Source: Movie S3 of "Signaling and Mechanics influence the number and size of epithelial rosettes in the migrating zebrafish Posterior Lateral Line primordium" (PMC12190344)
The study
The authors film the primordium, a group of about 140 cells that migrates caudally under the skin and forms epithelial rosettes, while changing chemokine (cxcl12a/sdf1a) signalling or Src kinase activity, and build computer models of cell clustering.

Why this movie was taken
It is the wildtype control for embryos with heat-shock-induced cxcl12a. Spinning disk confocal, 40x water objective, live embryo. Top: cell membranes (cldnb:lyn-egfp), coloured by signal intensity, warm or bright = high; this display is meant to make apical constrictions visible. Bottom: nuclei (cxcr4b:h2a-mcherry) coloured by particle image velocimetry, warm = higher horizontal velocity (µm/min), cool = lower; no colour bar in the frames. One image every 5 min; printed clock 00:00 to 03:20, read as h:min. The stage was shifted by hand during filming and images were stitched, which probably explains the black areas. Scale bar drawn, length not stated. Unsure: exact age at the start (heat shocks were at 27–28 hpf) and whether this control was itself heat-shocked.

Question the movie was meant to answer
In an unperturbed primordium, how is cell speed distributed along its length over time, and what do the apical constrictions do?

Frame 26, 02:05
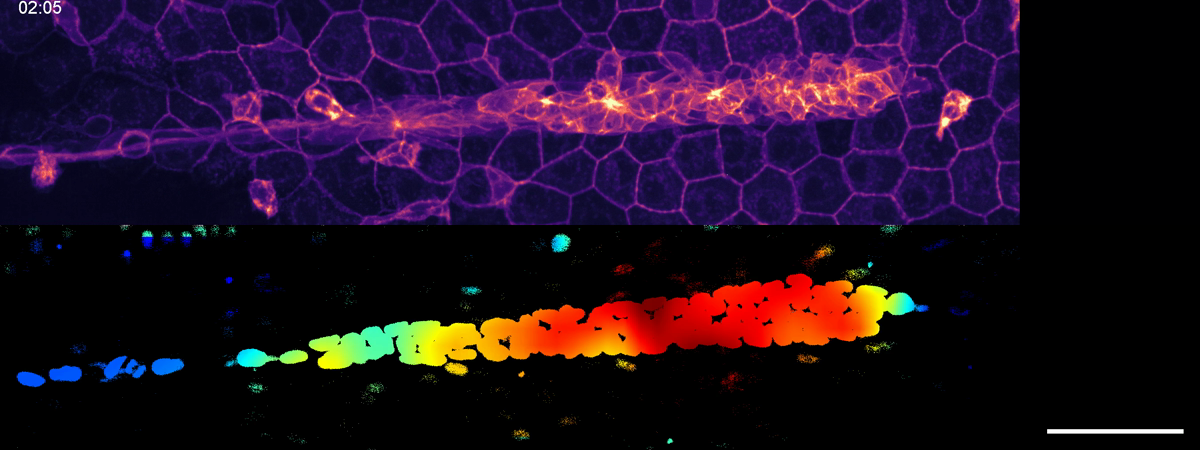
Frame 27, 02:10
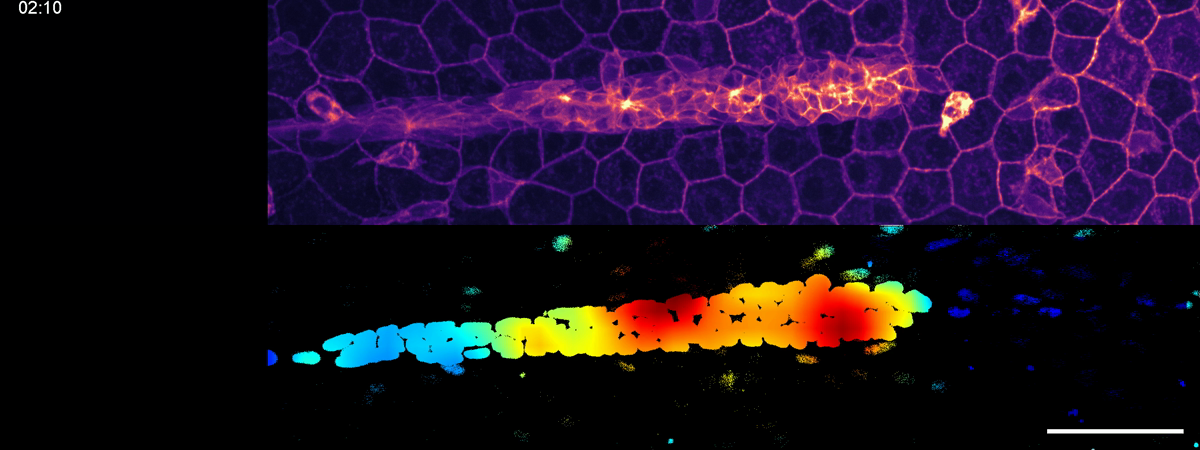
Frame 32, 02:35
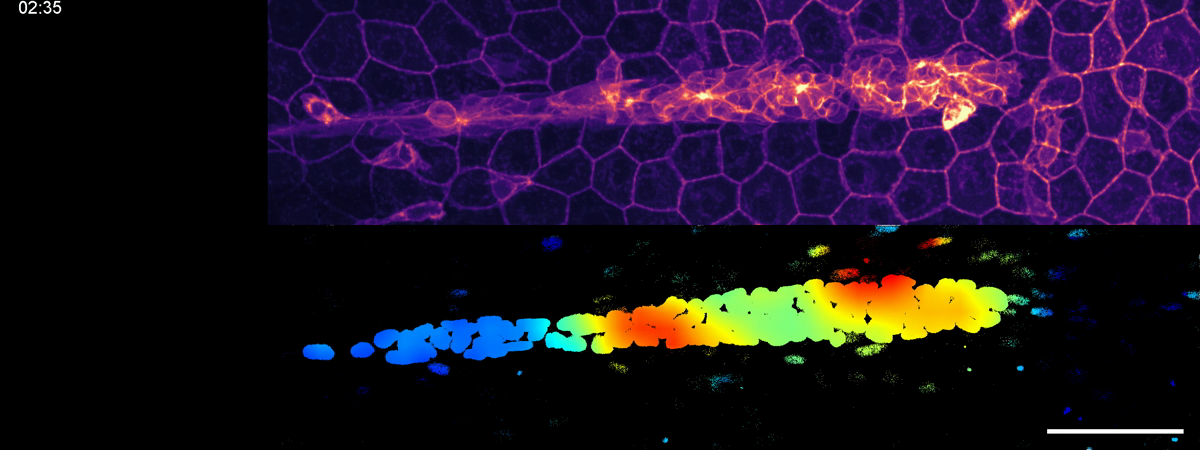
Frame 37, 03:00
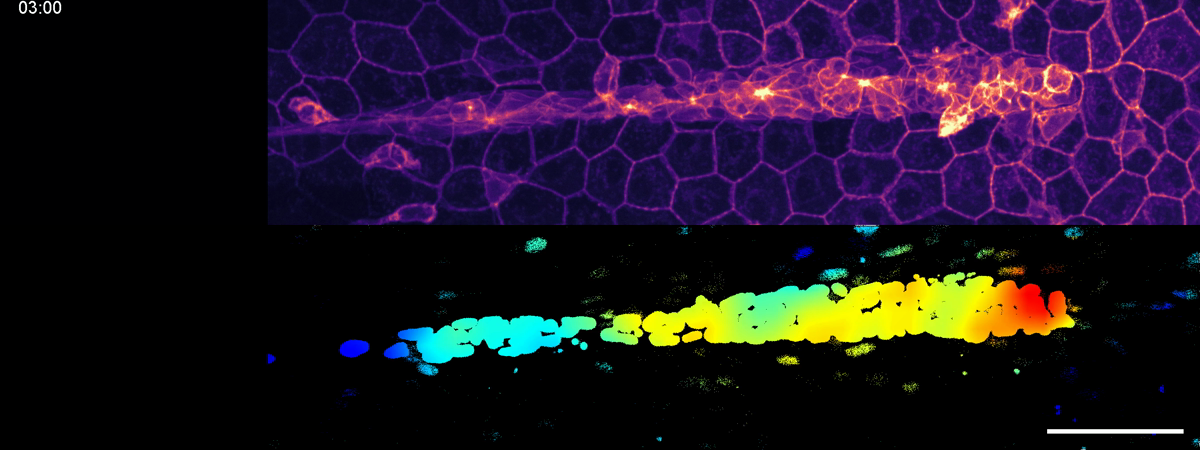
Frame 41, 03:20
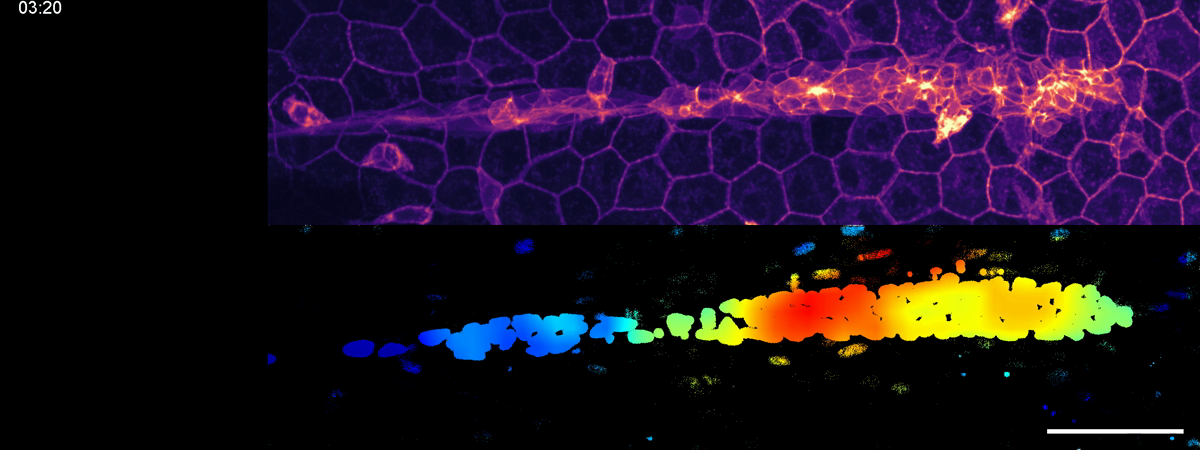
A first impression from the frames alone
A membrane-labelled cell in the skin changes shape and shifts toward the path, meeting the tip. Seen: when the view opens at 02:10, a cldnb-reporter cell smaller and brighter than the large polygonal skin cells lies well below the path. Between about 02:15 and 02:50 it elongates, shows a ragged leading side, shifts toward the path by roughly a cell width while surrounding skin borders stay put, rounds up again and lies beside the primordium tip. The notes do not mention it. Known: motile ionocyte progenitors and immune cells move within zebrafish skin, and skin-derived ionocytes enter neuromasts at later stages. Inference: it could be a motile ionocyte precursor or another skin-resident cell, meeting the primordium by chance or by attraction. Its identity after contact is not clear, because projected primordium membrane overlaps it.

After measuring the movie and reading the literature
Single skin cell crawls to the primordium's side
One small membrane-labelled cell in the fish skin crawls about a cell width to the edge of the migrating lateral line primordium as its tip arrives; similar cells crawl in two other embryos, and whether this one was attracted or met the primordium by chance is untested.

Embryonic zebrafish skin is two-layered: large flat outer cells over basal cells, among which ionocyte precursors are scattered. The lateral line primordium passes beneath. The first reader saw one small reporter-positive cell move toward the path and meet the primordium tip. What that cell is, and whether it was attracted, cannot be tested here: there are no markers, z-stacks or embryos without a primordium.

The event itself is real, for one cell in one embryo. At frame 27 it lies below the path with a thin process already pointing to it. Over about 45-50 minutes it stretches, spreads a ragged front under the neighbouring skin cell, draws up its pear-shaped rear and settles against the primordium's margin. With skin drift removed, signal at the origin falls to background and at the destination doubles, while nearby skin is unchanged. The kymograph shows one continuous sloping band between flat borders. The shift is 14-16 um by eye and 8 um toward the path in a shorter automatic track. The bright round cell at the tip in frames 36-39 is a different, primordium cell.

Spreading starts while the nearest primordium nucleus is about 25 um away, so the cell is not pushed. No bright cxcr4b nucleus moves with it, against a stray primordium cell and, less strongly, a leukocyte.

Similar cells crawl in two of two other embryos: three followed by eye in the heat-shock movie, one toward the path and two away, and at least one in the control-morpholino movie. Of 35 fast automatic tracks in three embryos, 15 went toward the path, 10 away, 10 neither (p = 0.42). Against this reading, the heat-shock embryo alone gave 5 toward and 1 away, and the two largest movers in these other embryos both went toward the path. The tracks include some junctions and sessile cells, so a modest bias remains possible.

The best explanation is a motile skin cell, perhaps an ionocyte precursor, whose wandering met the primordium by chance. Small basal skin cells in this reporter line are known to migrate into mature neuromasts at 3 days, and differentiating ionocytes are scattered in the skin by 24 hours. What is left as new is one contact with the moving primordium, without visible invasion.

Figure 1A stops at 100 minutes, before the event, and the passages of the paper, supplement and journal version returned by keyword treat skin only as substrate or model layer. Nine keyword searches found no report of such contact, which is weak evidence of absence.

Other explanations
1. Attraction by the primordium or by path cues: about 22%. For: the process points to the path, movement precedes contact, the cell stops at the margin, 5 vs 1 in media-2, and the two largest movers elsewhere go toward the path. Against: pooled 15 vs 10 (p = 0.42), 10 vs 9 without media-2; one of those large movers was far ahead of the tip and the other moved as the primordium had mostly passed. The decisive test was not available.
2. Passive displacement by the primordium: <5%. It moves toward, starts before arrival, with ragged front and retracting tail.
3. Macrophage or neutrophil: about 6%. Protrusive, but carries the cldnb reporter, is slow and smooth-bodied, with no cxcr4b nucleus above background; a silent reporter is not excluded.
4. Stray primordium cell: about 2%. No bright nucleus.
5. Projection artefact: <3%. Continuous outline and kymograph band; no z-stack to settle it.

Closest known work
Nearest: PMC11528218 (Peloggia 2024, opened, passages). In cldnb:lyn-EGFP fish small basal skin cells next to neuromasts migrate, divide and invade mature neuromasts as ionocyte pairs (time-lapse at 3 dpf); mature skin ionocytes are not motile. Same: reporter, small motile skin cell, contact with lateral line tissue. Left as new: only the setting, one undivided cell touching the migrating primordium at about 30 hpf, with no invasion seen.
PMC1810426 (opened, passages): differentiating ionocytes are scattered in the epidermis by 24 hpf; no crawling in the passages read.
PMC7688310 (opened, passages): the primordium needs overlying skin (periderm and basal layers); no individually motile skin cell in the passages read.
PMC6459544: search abstract only, ionocyte progenitors from epidermal stem cells.
Peloggia 2021 was not found in the searches; known only as cited in PMC11528218.

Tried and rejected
Rear-edge tracing failed because a skin border crosses the cell. One control box was invaded by the cell. The automatic track gave a smaller shift than the reading by eye. Automatic tracks include skin vertices and sessile cells, and media-5 tracks may carry view-shift error; pooled counts are rough, and media-2 alone leans toward the path (5 vs 1). One script had a syntax error. A biased direction was not demonstrated and not excluded. Identity cannot be resolved without markers or z-stacks.

